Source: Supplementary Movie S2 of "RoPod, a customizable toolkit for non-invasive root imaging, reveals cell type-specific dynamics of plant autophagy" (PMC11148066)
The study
The authors developed RoPods, 3D-printed chambers with a built-in microscopy coverslip, in which Arabidopsis seedlings germinate, grow, are treated and are imaged without being remounted. They use them for long time-lapse imaging of roots.

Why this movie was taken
It tests whether a treatment can be applied during a long recording, with root hair growth as the read-out. Two wild-type (Col-0) seedlings, about one week old, grow in RoPod v5 chambers on agar 0.5x MS without sucrose, on a microscope flipped for vertical specimens (10x objective). Left panel: control, liquid 0.5x MS added. Right panel: liquid 0.5x MS + 1% sucrose added (about 0.8% final). Both are recorded for about 4 h before the liquid is injected, then for about 8 h more; the labels at the top show the current medium. Greyscale images with no fluorescent marker described; z-stacks cover 240 µm. Stated interval 8 min; the printed clock (h:min:s) runs from 00:00:00 to 12:26:00. Scale bar 200 µm.

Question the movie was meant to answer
Does adding sucrose during imaging affect root hair growth, compared with adding medium alone?

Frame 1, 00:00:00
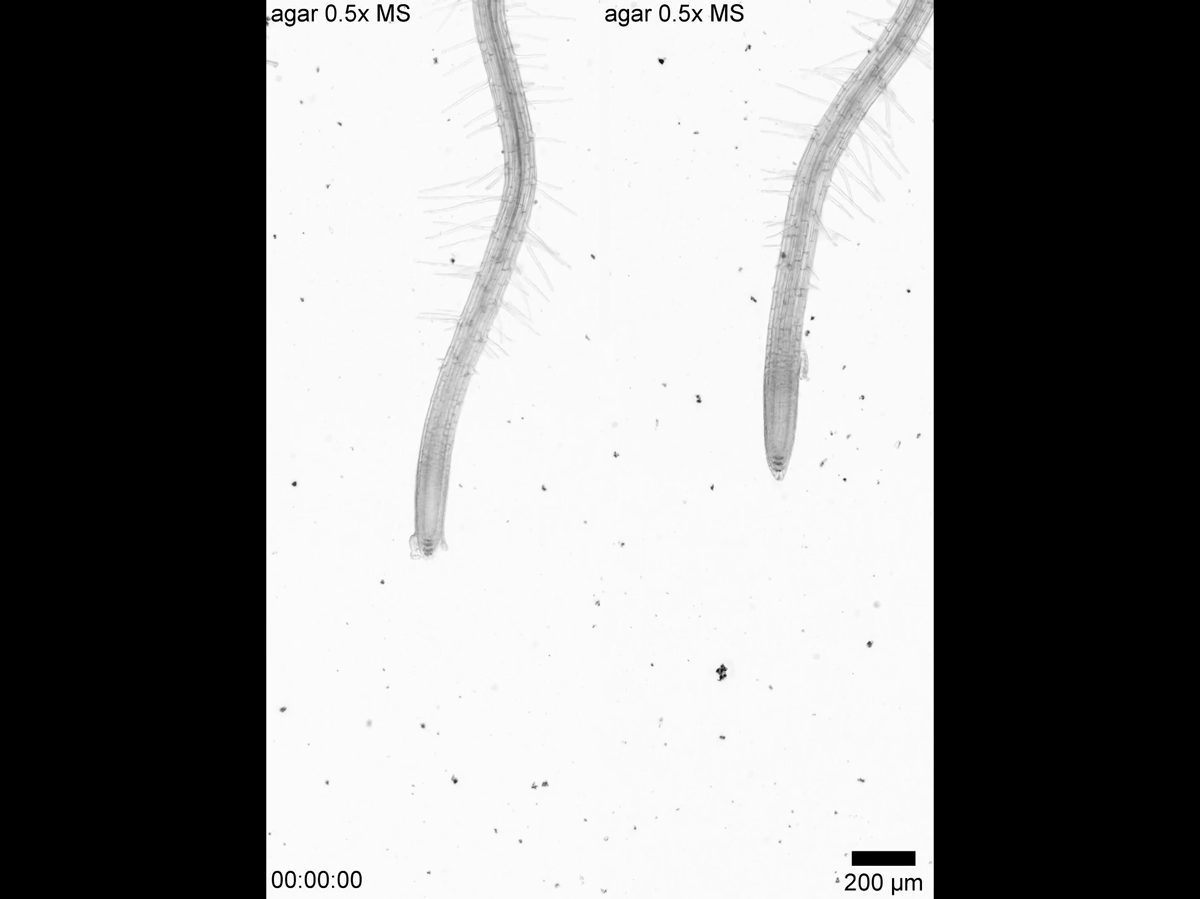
Each Arabidopsis root is a growth axis that renews itself from the tip. Stem cells and the meristem make files of small cells, which elongate rapidly farther back and push the tip forward. As elongation ends, epidermal trichoblasts each bulge near one end and send out a root hair. The hair grows only at its apex, where vesicles deliver wall material under control of a ROP GTPase patch, reactive oxygen species and a calcium gradient, while turgor drives extension. None of these molecules is visible here.

Both seedlings look healthy and similarly organised on sugar-free agar. Dark tiers at each tip are probably starch-filled columella amyloplasts, the gravity sensors, and the cap is shedding cells, with loose ones around the control tip and along the other root's flank. Hairs first emerge roughly 0.6 mm behind each tip and lengthen toward the shoot, to about 200 µm or more, so position along the root reads as hair age.

Hair growth costs carbon, which these roots must get mainly from the shoot. Added sucrose could serve as fuel, signal or osmotic load; the medium-only control separates these from the effect of flooding. A single frame cannot give growth rates, so the coming four hours set each root's baseline.

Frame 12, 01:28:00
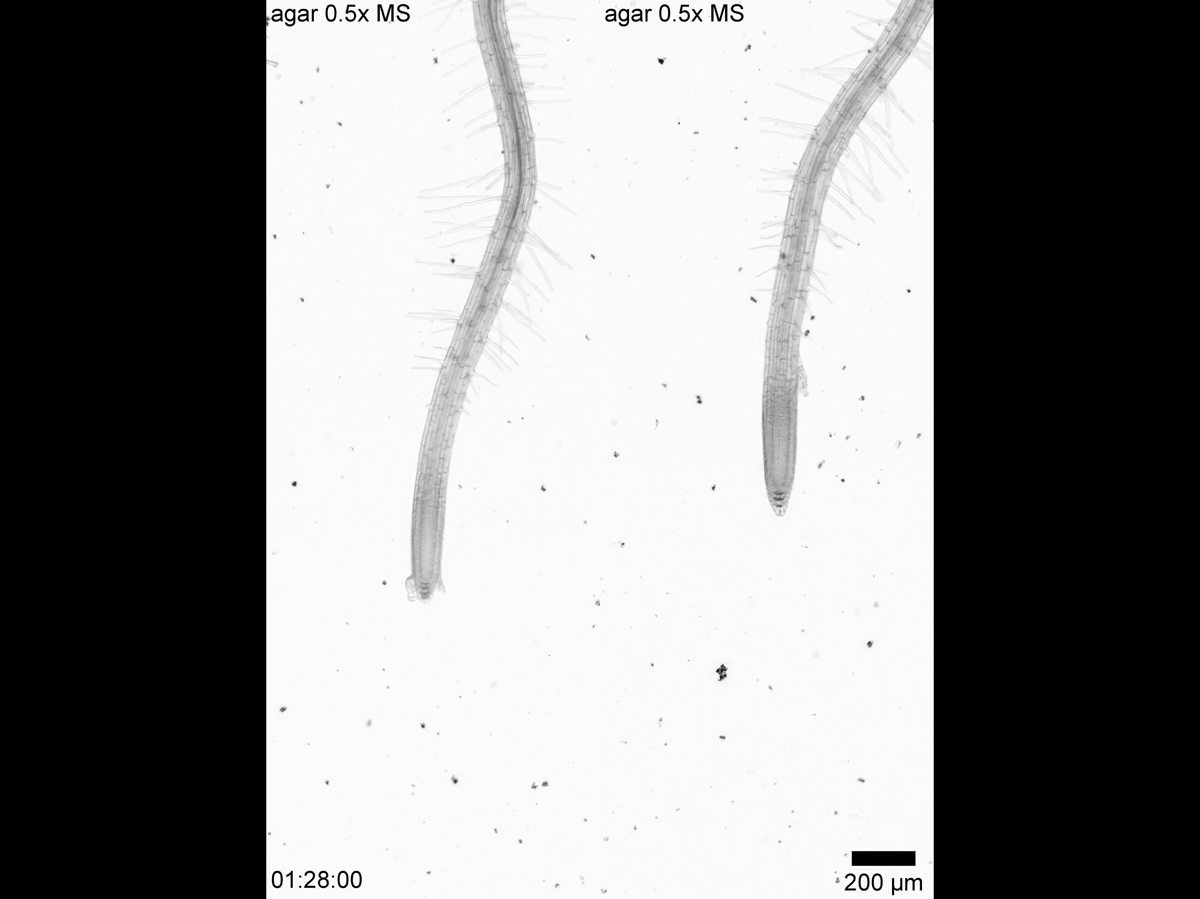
Both roots are growing without interruption, with elongation and hair growth running together. In 88 minutes the control tip advances about 135 µm and the other about 110 µm, roughly 92 and 76 µm/h. The control is already slowing within this interval, from about 100 to below 80 µm/h, while the other holds near 70-77 µm/h. The hair-bearing tissue stays put, so the thrust comes from cells expanding between it and the meristem. The shed cap cells beside the right-hand root fit this: they shift only about 45 µm, so they are probably carried by partly elongated epidermis.

Trichoblasts leaving the elongation zone start new hairs, so the youngest bulges now lie nearer the tip's earlier position. Young hairs lengthen visibly; one control bulge becomes a hair of nearly 100 µm, at 1 µm/min or a little more. The long hairs farther back barely change, so they have probably ended tip growth. Any sucrose effect should therefore be sought in young or newly initiated hairs, against the modest difference in root growth already present.

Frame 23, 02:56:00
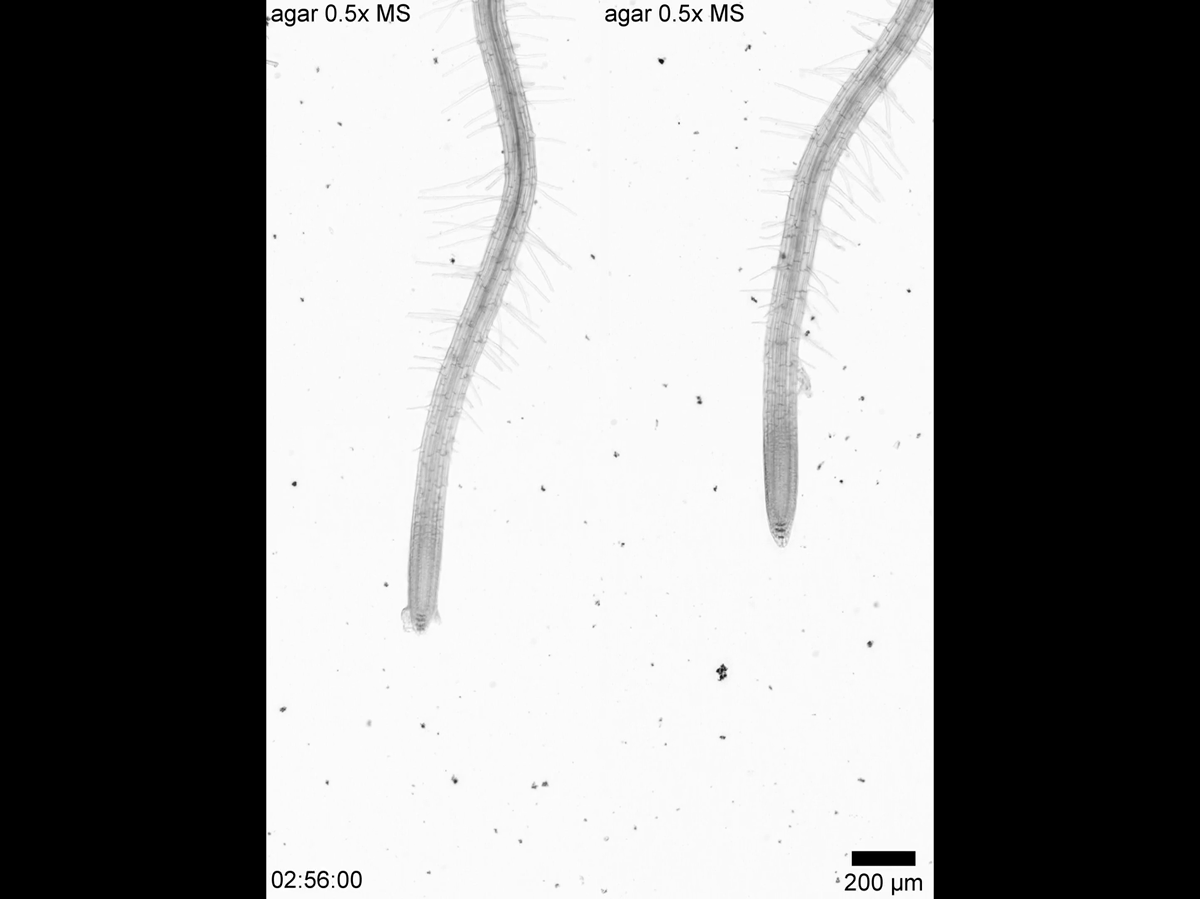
Both roots keep extending in the sugar-free condition, but more slowly. Each tip advances roughly 100 µm in these 88 minutes, about 68 µm/h. This erases their earlier difference, which was therefore probably ordinary fluctuation. The slowing precedes any treatment, so the baseline is drifting. Carbon supply, resistance of the agar or imaging conditions could contribute; the frames cannot tell.

In the right-hand root, the dense meristem travels with the tip, while the shed cap cells on its flank barely move now. The epidermis beneath them has therefore probably finished elongating, supporting the earlier idea that cells carried them while still expanding.

The hair zone follows. In both roots, new hairs emerge tipward of the previous youngest ones. Control hairs begun during the recording reach about 60-115 µm, and those that started first have already nearly stopped. The right-hand root behaves less uniformly: some of its new hairs stop near 100 µm, but one that had barely emerged before this interval extends to about 140 µm. Some trichoblasts of this root thus already make longer hairs without sugar, so later comparisons should be made within each root.

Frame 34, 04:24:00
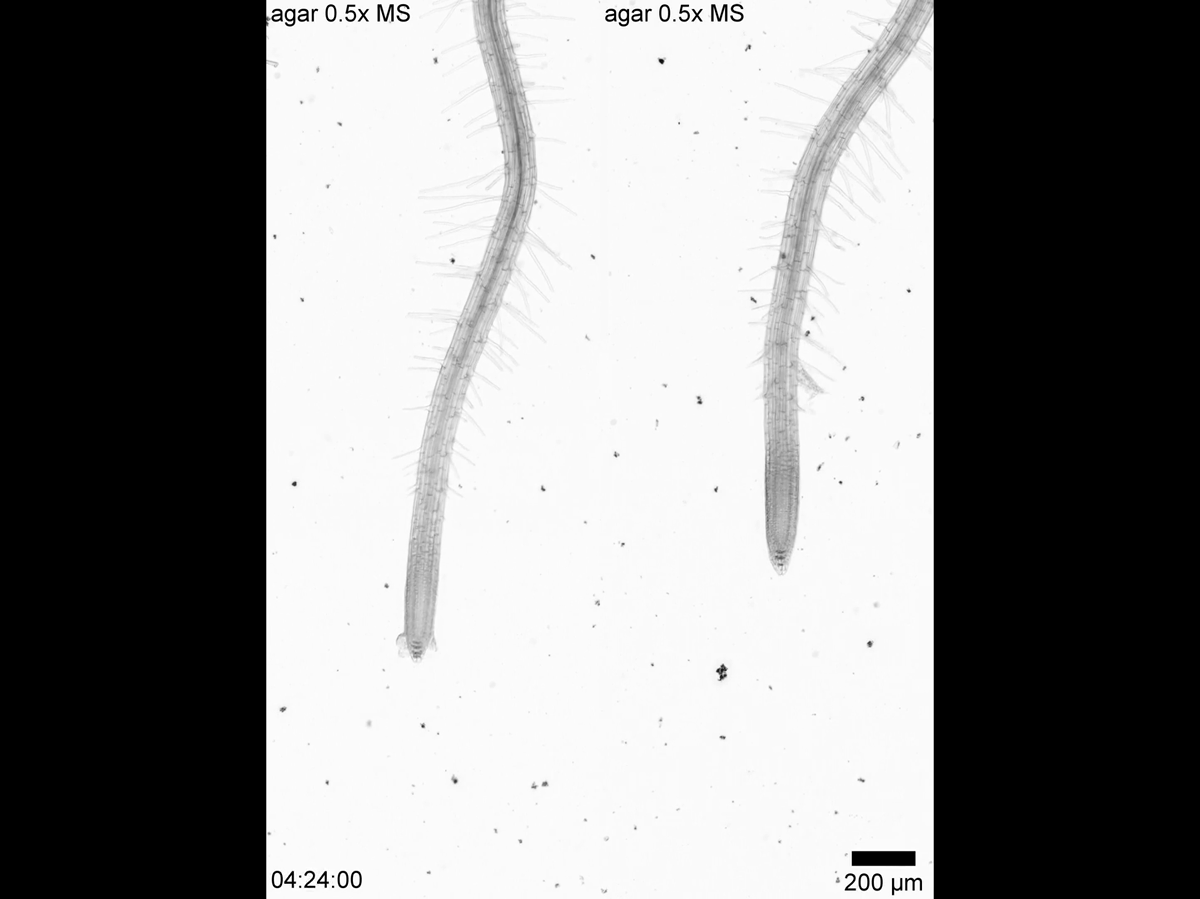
Both roots are still in their untreated state, and the growth machinery is running without a visible stall, though a little slower again. Each tip advances nearly 90 µm in 88 minutes, near 60 µm/h. The two roots now match closely, and this gentle slowing is the trend against which any later change must be judged.

Hair initiation keeps pace with elongation. Trichoblasts that were smooth or barely bulging now carry short hairs in both roots, so the hair-free tip stays about 0.5-0.6 mm long. Several young hairs on the right-hand root have lengthened markedly, some past 100 µm and one to about 170 µm, whereas control hairs begun during the recording have reached at most about 120 µm. The right-hand root therefore enters the treatment with somewhat stronger hair growth, and any later hair difference must exceed this one.

The shed cap cells on that root swing outward but are not carried tipward. Hairs emerging from the now-stationary epidermis beneath are probably prying them off, though loosening of the dead cells alone could contribute.

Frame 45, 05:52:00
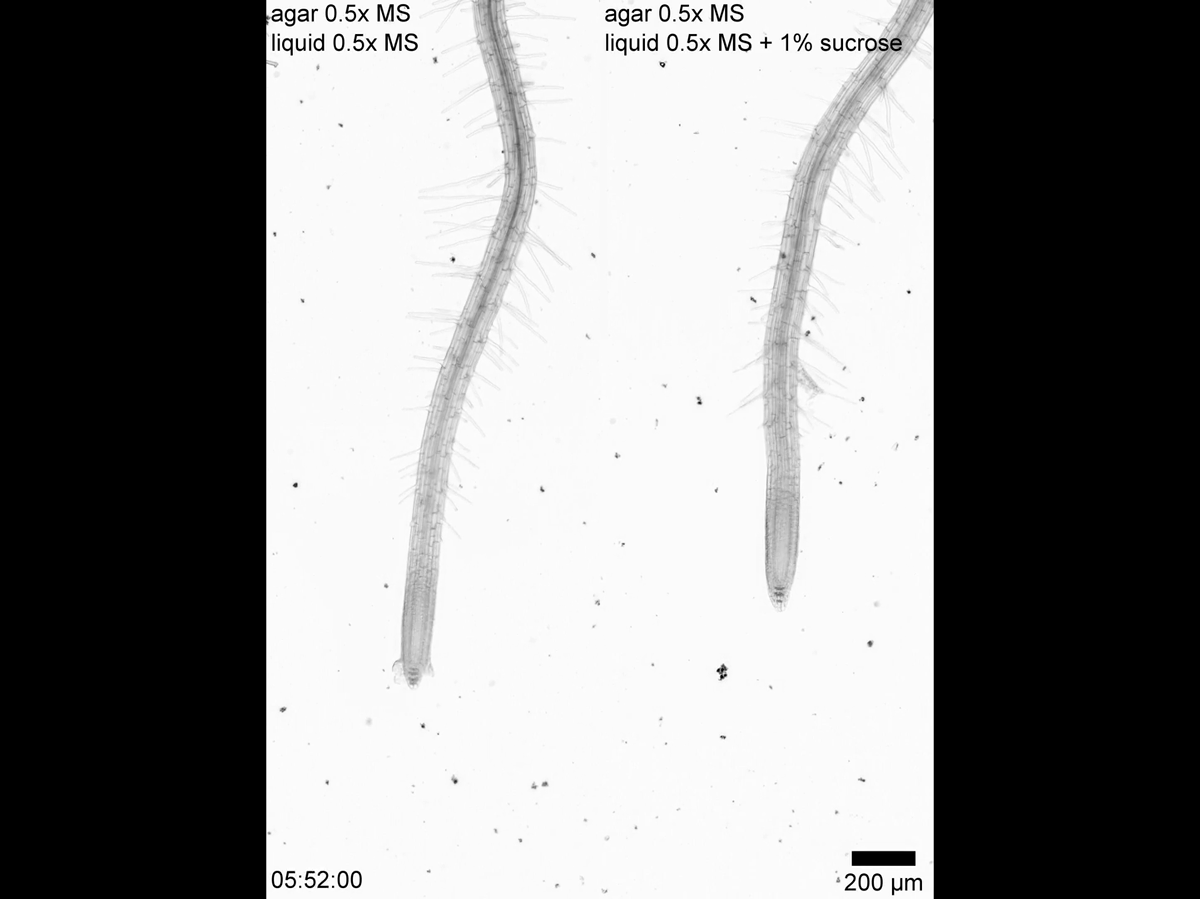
Both roots tolerate the medium change, which comes early in this interval, by 04:40, and the sucrose-treated root begins to pull ahead. The control tip advances about 84 µm, keeping its baseline near 57 µm/h, so adding liquid alone causes no visible stall. The treated tip gains about 115 µm, rising from about 60 to roughly 90 µm/h within the first hour of exposure. Its earlier slowing has reversed.

Young hairs extend in both roots, but for different times. Control hairs grow at about 0.8-1 µm/min and then stop: several have ended, or nearly ended, at only 70-105 µm by the end of the interval. Young hairs near the treated root's shed cap cells gain about 75-105 µm, around 0.9-1.2 µm/min, and the leading ones show no slowing. They started before treatment and do not visibly jump in speed when liquid arrives, so sugar may be delaying their arrest, or this root may simply make longer hairs. Older hairs do not resume growth in either root.

The gradual rise in root elongation fits sugar uptake feeding metabolism or growth signalling, and argues against a growth-limiting osmotic load. With one root per condition, spontaneous fluctuation remains possible.

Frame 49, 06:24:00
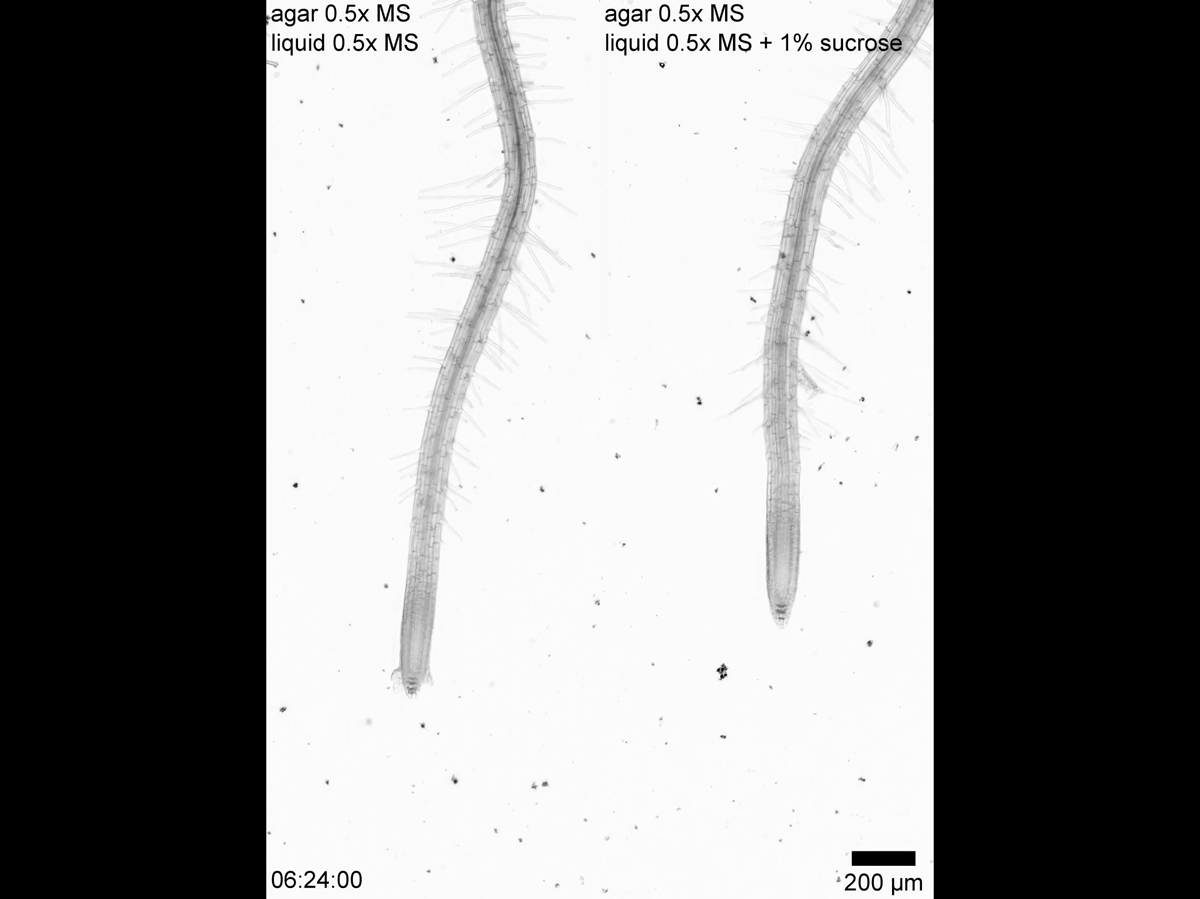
The sucrose-treated root sustains its faster extension, mainly through cell expansion behind the meristem, and its young hairs keep growing while most control hairs have stopped. Its tip advances about 54 µm in 32 minutes, near 100 µm/h and in even steps, whereas the control gains about 30 µm, near 56 µm/h. The difference now looks less like a brief fluctuation. In the treated root, the dense meristem moves forward with the tip while the hair-bearing epidermis stays in place, so the pale elongation zone between them stretches. Division could contribute later, but it cannot be seen here.

Several hairs near the treated root's shed cap cells each gain roughly 35 µm, about 1.1 µm/min, and the longest now exceed 150 µm. Tipward of them, new bulges on both flanks become short hairs. In the control, the slightly older hairs stay at 70-105 µm, the youngest true hair gains only a few micrometres, and only the newest bulge is beginning to extend. Hair speed in the treated root is little different from that of growing control hairs earlier, so the first visible hair effect is probably a longer growth period. Sugar, or the energy and TOR signalling it supports, could prolong apical secretion, though this root already made longer hairs before treatment.

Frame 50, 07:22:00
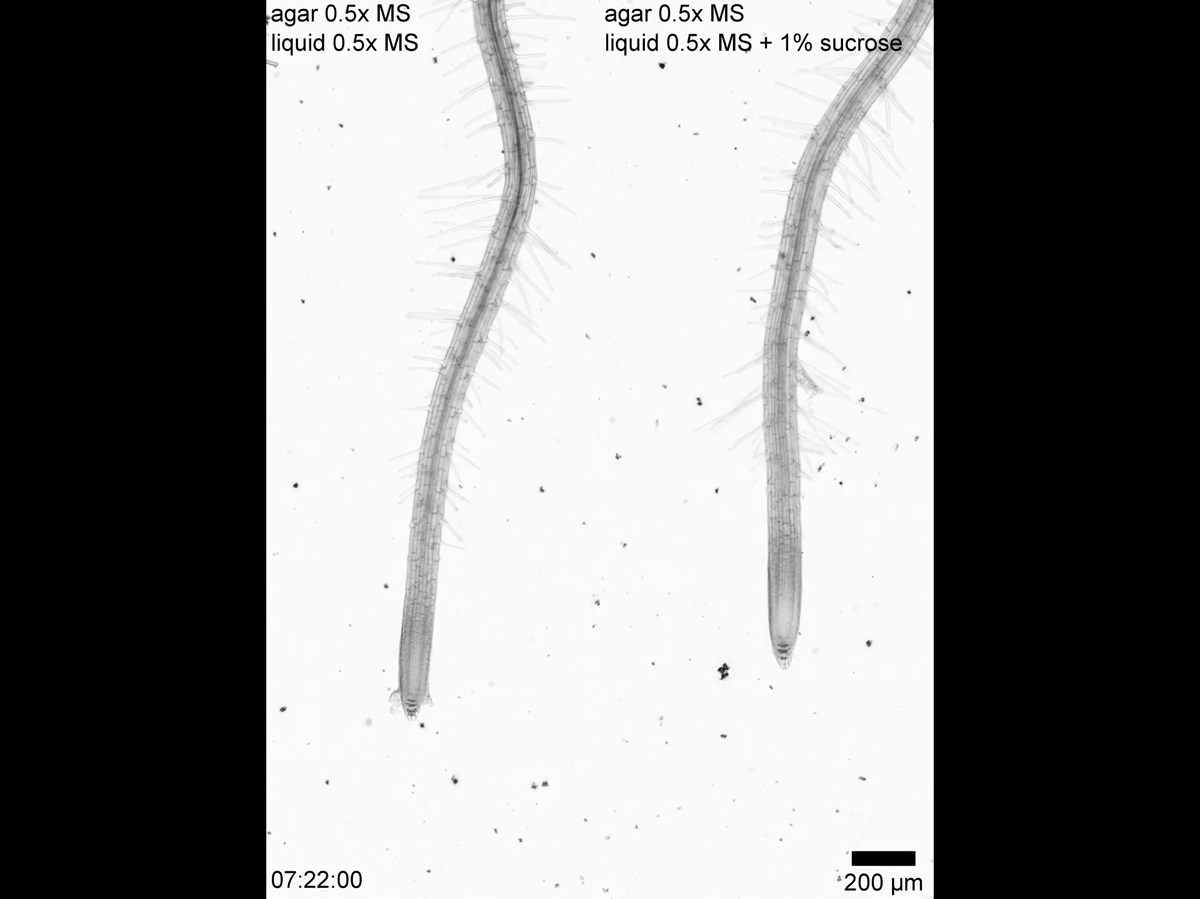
The sucrose-treated root now accelerates further, and its young hairs continue to extend vigorously past the length at which control hairs stop. Its tip advances about 130 µm in 58 minutes, near 135 µm/h. The control gains about 70 µm, near 72 µm/h, so part of the rise may be shared drift. The treated meristem keeps roughly its previous length, pointing to cell expansion behind it as the main driver.

In the treated root, one hair below the shed cap cells extends from about 165 to 240 µm and a younger neighbour from about 50 to 140 µm. That is 1.3-1.6 µm/min. Several further short hairs have emerged tipward of them on both flanks. The control is not inactive: its newest bulge becomes a hair of about 85 µm, gaining roughly 65 µm at about 1.1 µm/min, and fresh bulges appear tipward on both flanks. Its slightly older hairs, however, remain fixed at 70-95 µm.

Growing apices therefore differ only moderately in speed, and the larger contrast is that control hairs end sooner. Imported sugar probably supplies energy and wall precursors for continued apical secretion, but the roots already differed in hair growth before treatment.

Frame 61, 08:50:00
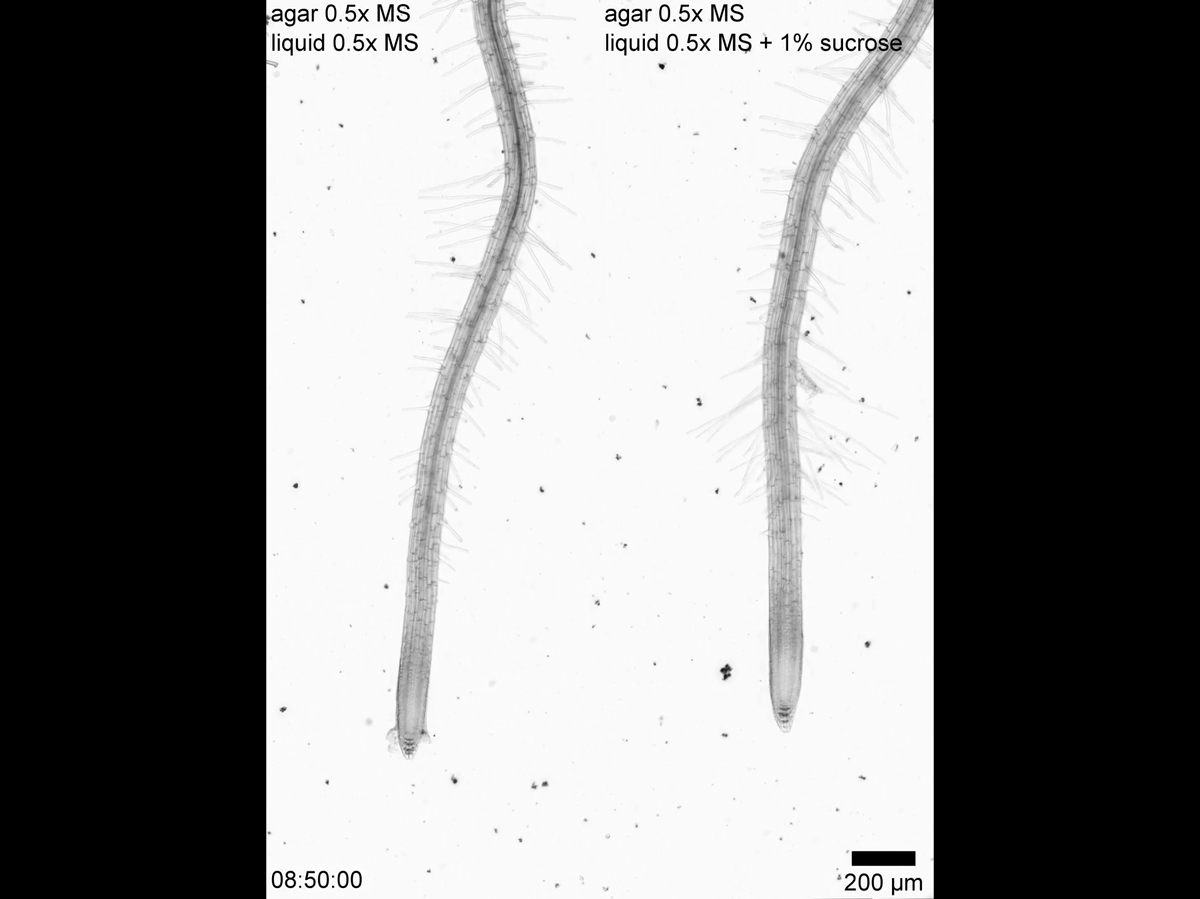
The sucrose-treated root has settled into a fast, sustained growth phase, with strong hair outgrowth following it. Its tip advances about 200 µm in 88 minutes in even steps, near 136 µm/h, while its dense meristem keeps roughly its length. Faster output of elongated cells therefore still explains the gain. The control adds about 120 µm, near 80 µm/h, so some recovery is shared, but the gap of about 50 µm/h persists.

In the treated root, successive young hairs below the shed cap cells lengthen on both flanks into a dense brush. The hairs that were already growing around the medium change now reach their limits, several ending at about 155-280 µm, while the longest are near 330-340 µm. New bulges appear tipward, keeping the hair-free tip near 0.6 mm. The control also starts at least three hairs on one flank, which reach about 40-65 µm, while the preceding hair slows to a stop near 90 µm. Because the treated root grows faster, its hairs at a given distance from the tip are younger yet often longer, which argues against age alone. Sugar probably sustains apical secretion for longer, though natural variation between roots remains possible.

